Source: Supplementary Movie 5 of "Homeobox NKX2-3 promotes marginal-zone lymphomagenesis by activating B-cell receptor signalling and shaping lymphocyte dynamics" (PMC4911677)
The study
The authors study the homeobox protein NKX2-3 in B cells, using transgenic mice (Eμ-NKX2-3) made to express human NKX2-3 in lymphocytes, and compare their B cells with wild-type (WT) ones.

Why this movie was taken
It belongs to a series on B cells from mice of 6, 12 and 18 months, with or without the chemokine CXCL12. Here, B cells purified from spleens of 12-month-old WT and transgenic mice are mixed 1:1 on an artificial lipid bilayer containing ICAM-1 (ligand of the integrin LFA-1) and coated with CXCL12. Left: DIC, cell shape. Right: interference reflection microscopy (IRM, cyan), the same field; dark patches mark close contact with the membrane. Dots and trailing tracks: red, WT (SNARF-1-labelled); green, transgenic (CFSE-labelled). Methods give one image every 8 s for 15 min; the caption says 15 min, 3 frames/sec (possibly playback speed). The file has 35 frames, so its true interval and duration are unsure. No clock or scale bar.

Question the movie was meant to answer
How do WT and transgenic B cells compare in shape, membrane contact and movement on ICAM-1 with CXCL12?

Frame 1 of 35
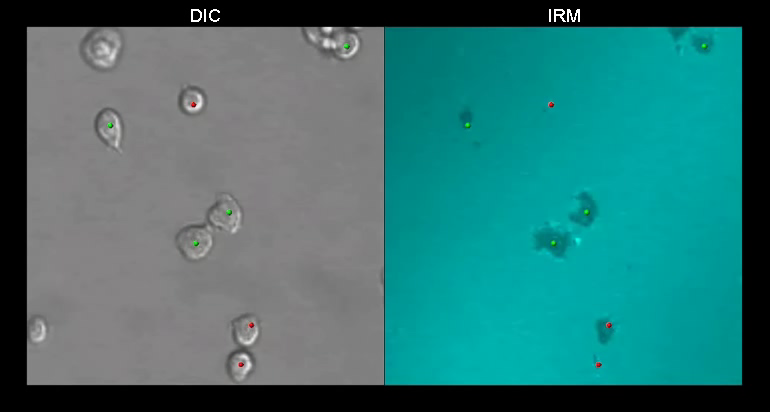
These splenic B cells are testing a minimal version of a vessel or lymphoid stromal surface: ICAM-1 to grip, CXCL12 to activate them. In lymphocytes generally, CXCL12 acts through the receptor CXCR4 and Gi signalling to Rap1 and talin, which switch LFA-1 into a conformation that binds ICAM-1. The same signal drives actin growth at a leading edge and myosin contraction at the rear, so adhesion and crawling are coupled. The experiment asks whether NKX2-3 changes that coupling, with WT and transgenic cells sharing one bilayer.

Adhesion is already under way and uneven. All four marked transgenic cells have a dark IRM contact. Two neighbouring ones are broadly spread, with ragged-edged footprints that suggest active lamellipodia, while a third is polarized into a teardrop, its main contact under the broad end and only a faint patch near its narrow tail, probably the uropod. Of three marked WT cells, one is compact and round with almost no contact, one has a clear but smaller footprint, and the lowest barely touches the bilayer. WT cells can therefore engage ICAM-1, but these few look less spread. Some may simply have landed later, and a single frame cannot show who migrates.

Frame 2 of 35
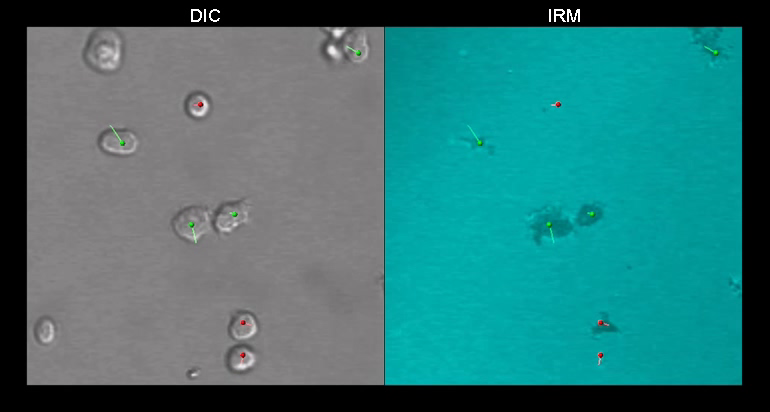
The transgenic cells are turning LFA-1 contacts over as they move, so their adhesions are dynamic rather than fixed. The teardrop cell has travelled toward its narrow end and become oval. Its broad contact has released, leaving thin, broken patches near where the faint one was. This weakens my reading of that end as a uropod: it may have been a leading protrusion, or the cell reversed polarity.

In the central pair, the left cell shifts while its footprint widens into a ragged, lacy margin, probably lamellipodia probing for new ICAM-1 bonds. Its neighbour draws its crescent contact into a compact oval and barely moves, so spreading and displacement need not go together.

The WT cells shift less. The middle one keeps a smaller, reshaped footprint, while the other two still have almost no contact. The round one's slight sideways shift may be passive: an unmarked cell moved the same way, while a fixed bilayer spot stayed put.

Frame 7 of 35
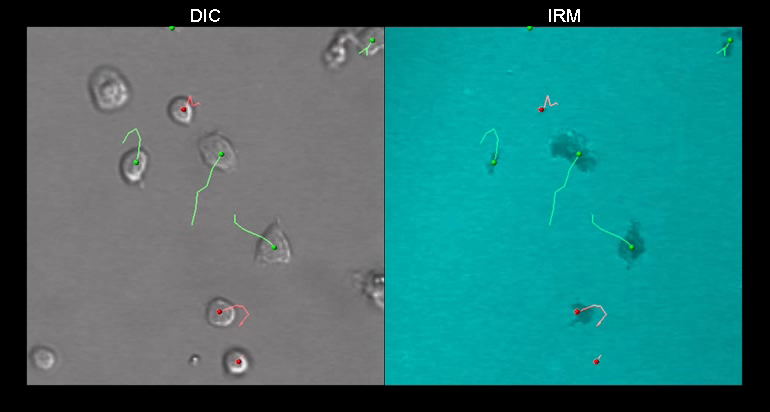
The central transgenic cells are crawling, coupling LFA-1 adhesion to actin-driven advance. They separate along different paths: the left one covers roughly two cell diameters, while its neighbour, nearly stationary before, travels more than one in another direction. Contact-free unmarked bodies drift over a diameter together, and the left cell moves against them, so flow cannot explain its path. Their footprints travel with them, shrinking and re-expanding, with no lasting contact left behind, so new bonds must form as old ones release. The neighbour slows at the end as its contact narrows and its body becomes triangular, with a point trailing behind it, probably a retracting rear.

The former teardrop cell turns back on itself and finishes compact over a small patch, so transgenic cells do not all stay spread or keep direction.

The middle WT cell now shows probable active migration, curving away from its WT neighbour with a footprint that enlarges at the end. The other two show essentially no contact yet wander little while the unmarked bodies drift, so they are probably weakly tethered rather than free, perhaps by links too few to darken IRM. Broad adhesion therefore tracks with displacement here, although the sample is small.

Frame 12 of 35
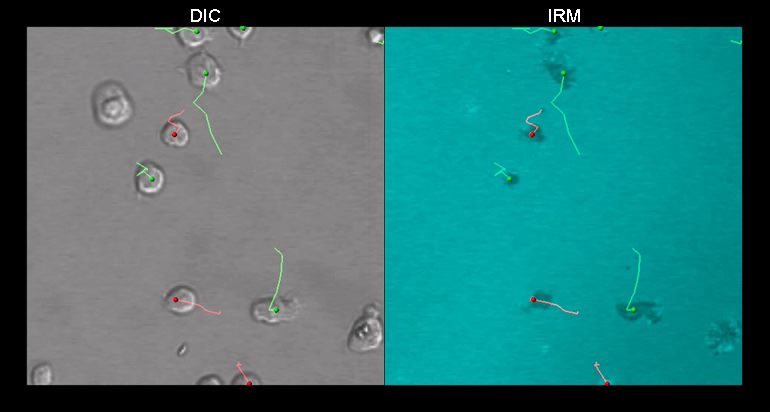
The two central transgenic cells keep crawling by renewing LFA-1 contacts at the front, each covering about two cell diameters. The triangular one moves away from its point, supporting my reading of a retracting rear. It elongates along its path, then forms a separate contact patch ahead of the main one. The footprint next broadens behind an arc-shaped edge, probably a lamellipodium, and finally flattens into a sideways band as the cell begins to turn. Forward spreading seems to precede rear release.

WT cells show that this machinery is not unique to transgenic cells. The middle one crawls over one diameter, briefly pointed forward on a reduced contact that later re-expands. The round WT cell, previously almost contact-free, gains a small footprint as it touches the passing transgenic cell. The patch persists once they part, so it is its own, though whether the collision caused it is unclear. The lowest WT cell, almost still until now, draws out a narrow extension and then jumps most of a diameter toward it, to the field edge. Contact-free unmarked bodies barely move in that step, so this looks like a polarized cell pulling itself along, although no IRM contact is visible and a neighbour beyond the edge could be involved.

The former teardrop cell spreads briefly, then shrinks back, going almost nowhere: transgenic behaviour remains mixed.

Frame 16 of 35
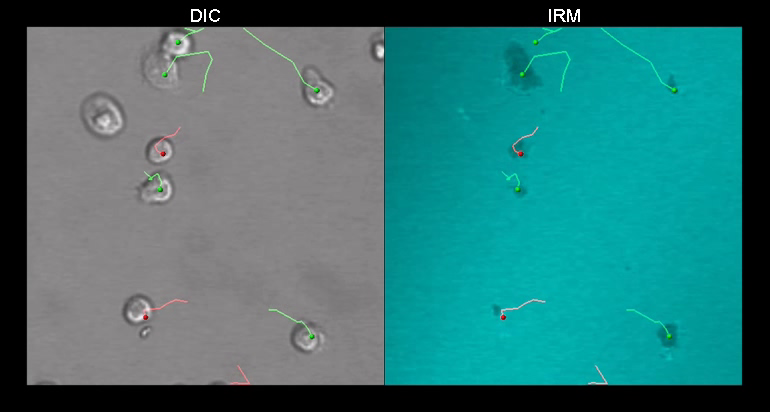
The upper central transgenic cell makes a U-turn by building adhesion first and moving its body afterward. Its footprint fans out widely, extends to one side while the cell's centre lags, and the body then follows and doubles back, still broadly spread. It touches another transgenic cell meanwhile, so contact guidance is possible.

The lower one advances along its sideways band, confirming that the band set up the turn, then slows and rounds over a compact contact. A newly entered transgenic cell crawls over two diameters nearly straight; its patchy footprint finally shrinks as the body becomes pear-shaped. The former teardrop cell repeatedly forms and loses patches with little progress, as if probing without stable polarity.

The round WT cell keeps its footprint through a brief touch with that cell. The middle WT cell shifts about one diameter as its contact dwindles. A loose particle and poorly attached cells drift in a similar direction, so part of this WT displacement may be passive; two of the transgenic cells move against that drift.

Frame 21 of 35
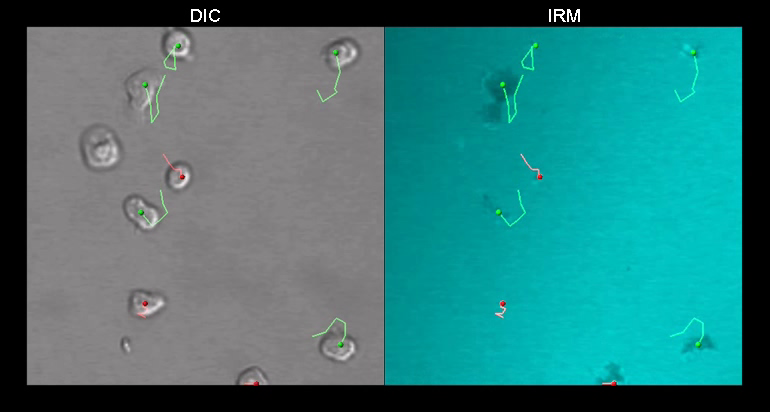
The lower right transgenic cell turns on newly laid LFA-1 contact: its ragged footprint extends to one side, the body follows, the contact shrinks, then a new extension lies on the side to which the cell hooks back. The upper central cell reverses without such a lead. Its footprint still reaches ahead in the old direction just before it turns; body and contact then swing aside together, and a new patch forms back toward its start while a fainter one, probably the contact being released, lingers behind. Contact can therefore precede a turn but need not. The frequent re-polarization may reflect uniform CXCL12, which gives no direction.

The other transgenic cells are less adherent. The upper central cell's transgenic neighbour is rounded over little or no contact. The formerly fast entrant also rounds up and loses nearly all contact, yet shifts about a diameter, probably on weak or brief bonds, since a contact-free unmarked cell moves the opposite way. The former teardrop cell finally makes about one diameter of progress before turning, ending elongated with a faint patch under one end.

The middle WT cell alternates between round and pointed without clear contact or much displacement, so shape change alone gives little traction. The round WT cell's footprint proves temporary, fading as it moves. A WT cell, possibly the one that left, appears at the lower edge with a broad, ragged footprint, so strong spreading is not exclusive to transgenic cells.

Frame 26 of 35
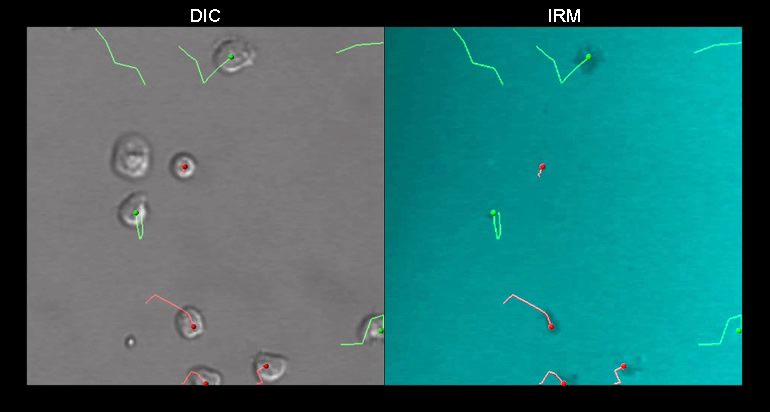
A transgenic cell beside the upper central one recovers its LFA-1 adhesion after rounding up, so poor attachment is a phase it can leave. It elongates and moves with little contact, flattens over a broad footprint, then turns sharply and crawls off with the contact beneath it. The upper central cell travels on a wide footprint and leaves the field, as does the upper right cell after forming a contact; the lower right cell, also broadly spread, reaches the field edge and is cut off by it. The former teardrop cell extends a tapered end over a small patch, then retreats and loses it, so its probing again yields no net progress.

The middle WT cell travels about one and a half diameters, its footprint appearing only late. An unmarked contact-free cell drifts the same general way, so early movement may be passive; the final turn on a firm patch is more convincingly active. The round WT cell stays put without visible contact while that unmarked cell drifts past, so it is probably weakly tethered. Two WT cells now hold changing footprints at the lower edge, so which one left earlier is uncertain.

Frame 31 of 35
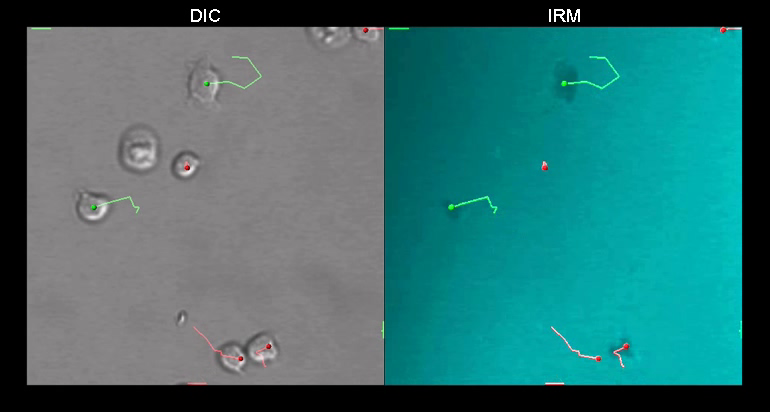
The former teardrop transgenic cell finally converts probing into travel. It first rounds up almost without contact, then puts out a protrusion on one side and moves more than one diameter that way as a new footprint forms beneath it. A loose particle drifts the other way, so this is probably active crawling, with LFA-1 bonds giving traction to a newly polarized cell.

The upper transgenic cell loops back by re-polarizing in steps. Its broad, ragged footprint shifts through the turn, shrinks as the body becomes a compact oval, then re-expands widely beneath a flattened cell, consistent with cycles of spreading and contraction.

The middle WT cell advances over one diameter, but its patch dwindles and disappears, so its later progress may rely on weak tethering or drift. It ends against a WT neighbour that keeps remodelling a real footprint, from pointed to compact to elongated, yet gains little ground. The round WT cell stays put without visible contact. Adhesion thus permits movement here but does not guarantee it.

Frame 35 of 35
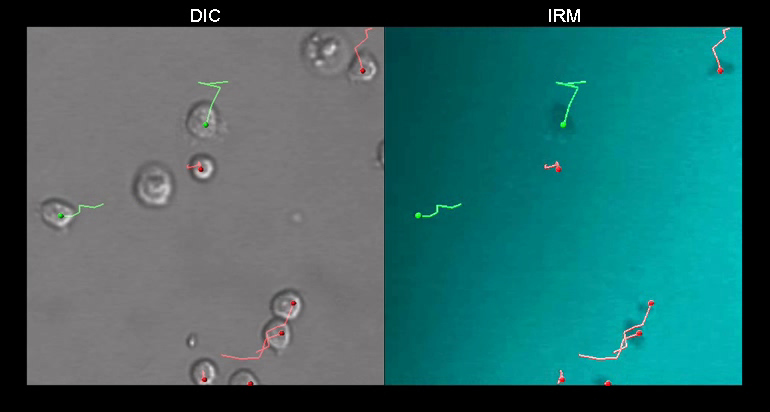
The WT cells now give their clearest active migration. The middle WT cell and its neighbour travel together for roughly one and a half diameters, still touching, with changing contact patches beneath the pair. A loose particle and an unmarked cell drift across their path and partly against it, so LFA-1 traction is likely, and the neighbour's remodelling contact now yields real progress. A third WT cell enters, elongates and moves over one diameter, ending on a firm footprint. The round WT cell shifts slightly with the drift, contact-free and probably passive.

The upper transgenic cell re-polarizes again. Its ragged footprint and its body stretch together across its previous path, reaching both ways; one end then lets go and the body moves over one diameter toward the other. Spreading comes before displacement, but here the release of one end, rather than a one-sided extension, seems to settle the direction. The former teardrop cell advances about one diameter against the drift, elongating and extending a point ahead, yet its footprint fades, suggesting weak or brief bonds, although IRM contrast is poor there.

Overall, the broadest footprints are mostly transgenic, but both genotypes crawl; these few cells cannot establish a difference in speed.

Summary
B cells crawl here by coupling chemokine signalling to integrin adhesion. In normal human B cells, CXCL12 raises LFA-1 affinity within minutes through JAK2 and RhoA (PMC4741449); in leukocytes generally, chemokine signals converge on Rap1, talin and kindlin to open the integrin (PMC9564206). LFA-1 then grips ICAM-1 while actin pushes the front and myosin retracts the rear. Frame numbers are the safest clock; if 35 frames span 15 min, each step is about 26 s.

At frame 1 all four marked transgenic cells had close contacts, while WT contacts ranged from clear to almost none. During frames 2–12 two transgenic cells crawled apart, carrying their footprints with them, so bonds formed and released continually. During frames 12–21 they turned repeatedly, often, though not always, extending contact before the body followed. One transgenic cell that entered on a broad contact had lost it by about frame 17 and re-spread at frame 24. The former teardrop cell probed with little net progress until about frames 29–31, then travelled. WT cells alternated between weak attachment and crawling, most convincingly during frames 31–35. Broad adhesion favoured movement but did not guarantee it. Contact-free unmarked cells drifted, while the round WT cell largely held its place, so it was probably weakly tethered.

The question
The movie answers partly. Transgenic cells more often spread into flat, ragged-edged shapes over broad footprints and made long, turning paths (frames 1, 7, 16, 26). WT cells were more often compact, with small, brief or absent contacts; the round one shows this best (frames 1, 7, 26, 35). In five transgenic and four WT cells followed here, a clear footprint lay under transgenic cells in about three quarters of observations and under WT cells in about half, and was roughly 2.4 times larger when present. Transgenic cells moved about 0.3–0.6 diameters per frame and WT cells about 0.1–0.4. That fits stronger or more frequent LFA-1 engagement in transgenic cells, but the ranges overlap: a WT cell spread broadly by frame 21, WT cells crawled in frames 31–35, and the former teardrop transgenic cell held little contact. With so few cells, plus drift and cells entering and leaving, this describes one field and does not establish a difference in speed. The companion 12-month movie without CXCL12 already shows some broadly spread transgenic cells and mostly small or absent WT contacts, so the contrast does not require CXCL12 on the bilayer. At 18 months with CXCL12, transgenic cells are mostly large and round with intermittent contact, so it is not constant with age.

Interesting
1. Footprints often extended toward the new direction before a spread transgenic cell turned (frames 12–17 are clearest): contact leaned toward the next step in 9 of 14 turns. One reversal (frames 19–20) went against the existing contact, and another turn (frames 33–35) followed spreading both ways and release of one end. Adhesion may bias direction without fixing it. I am fairly confident of the tendency, less of the cause. Test: faster IRM with F-actin and active-LFA-1 reporters, plus local LFA-1 blockade.

2. Cells of both genotypes switched between poor attachment and spreading: a transgenic cell lost contact by frame 17 and regained it by frame 24; the round WT cell held a footprint only from about frame 9 to 19; the middle WT cell lacked one from about frame 17 to 23. NKX2-3 might lengthen the adhesive state as well as enlarge the contact. The switching is clear; the link to NKX2-3 is a guess. Test: measure the duration of each state in many cells of both genotypes, with and without CXCR4 inhibitor.

3. Two touching WT cells moved together (frames 31–35), and a round WT cell gained a temporary footprint as it touched a transgenic cell (frames 9–10). Cell contact may promote adhesion or guide movement, but chance is quite possible. Test: compare footprint onset after collisions with matched isolated cells, in single-genotype and mixed cultures, with drift corrected using beads.

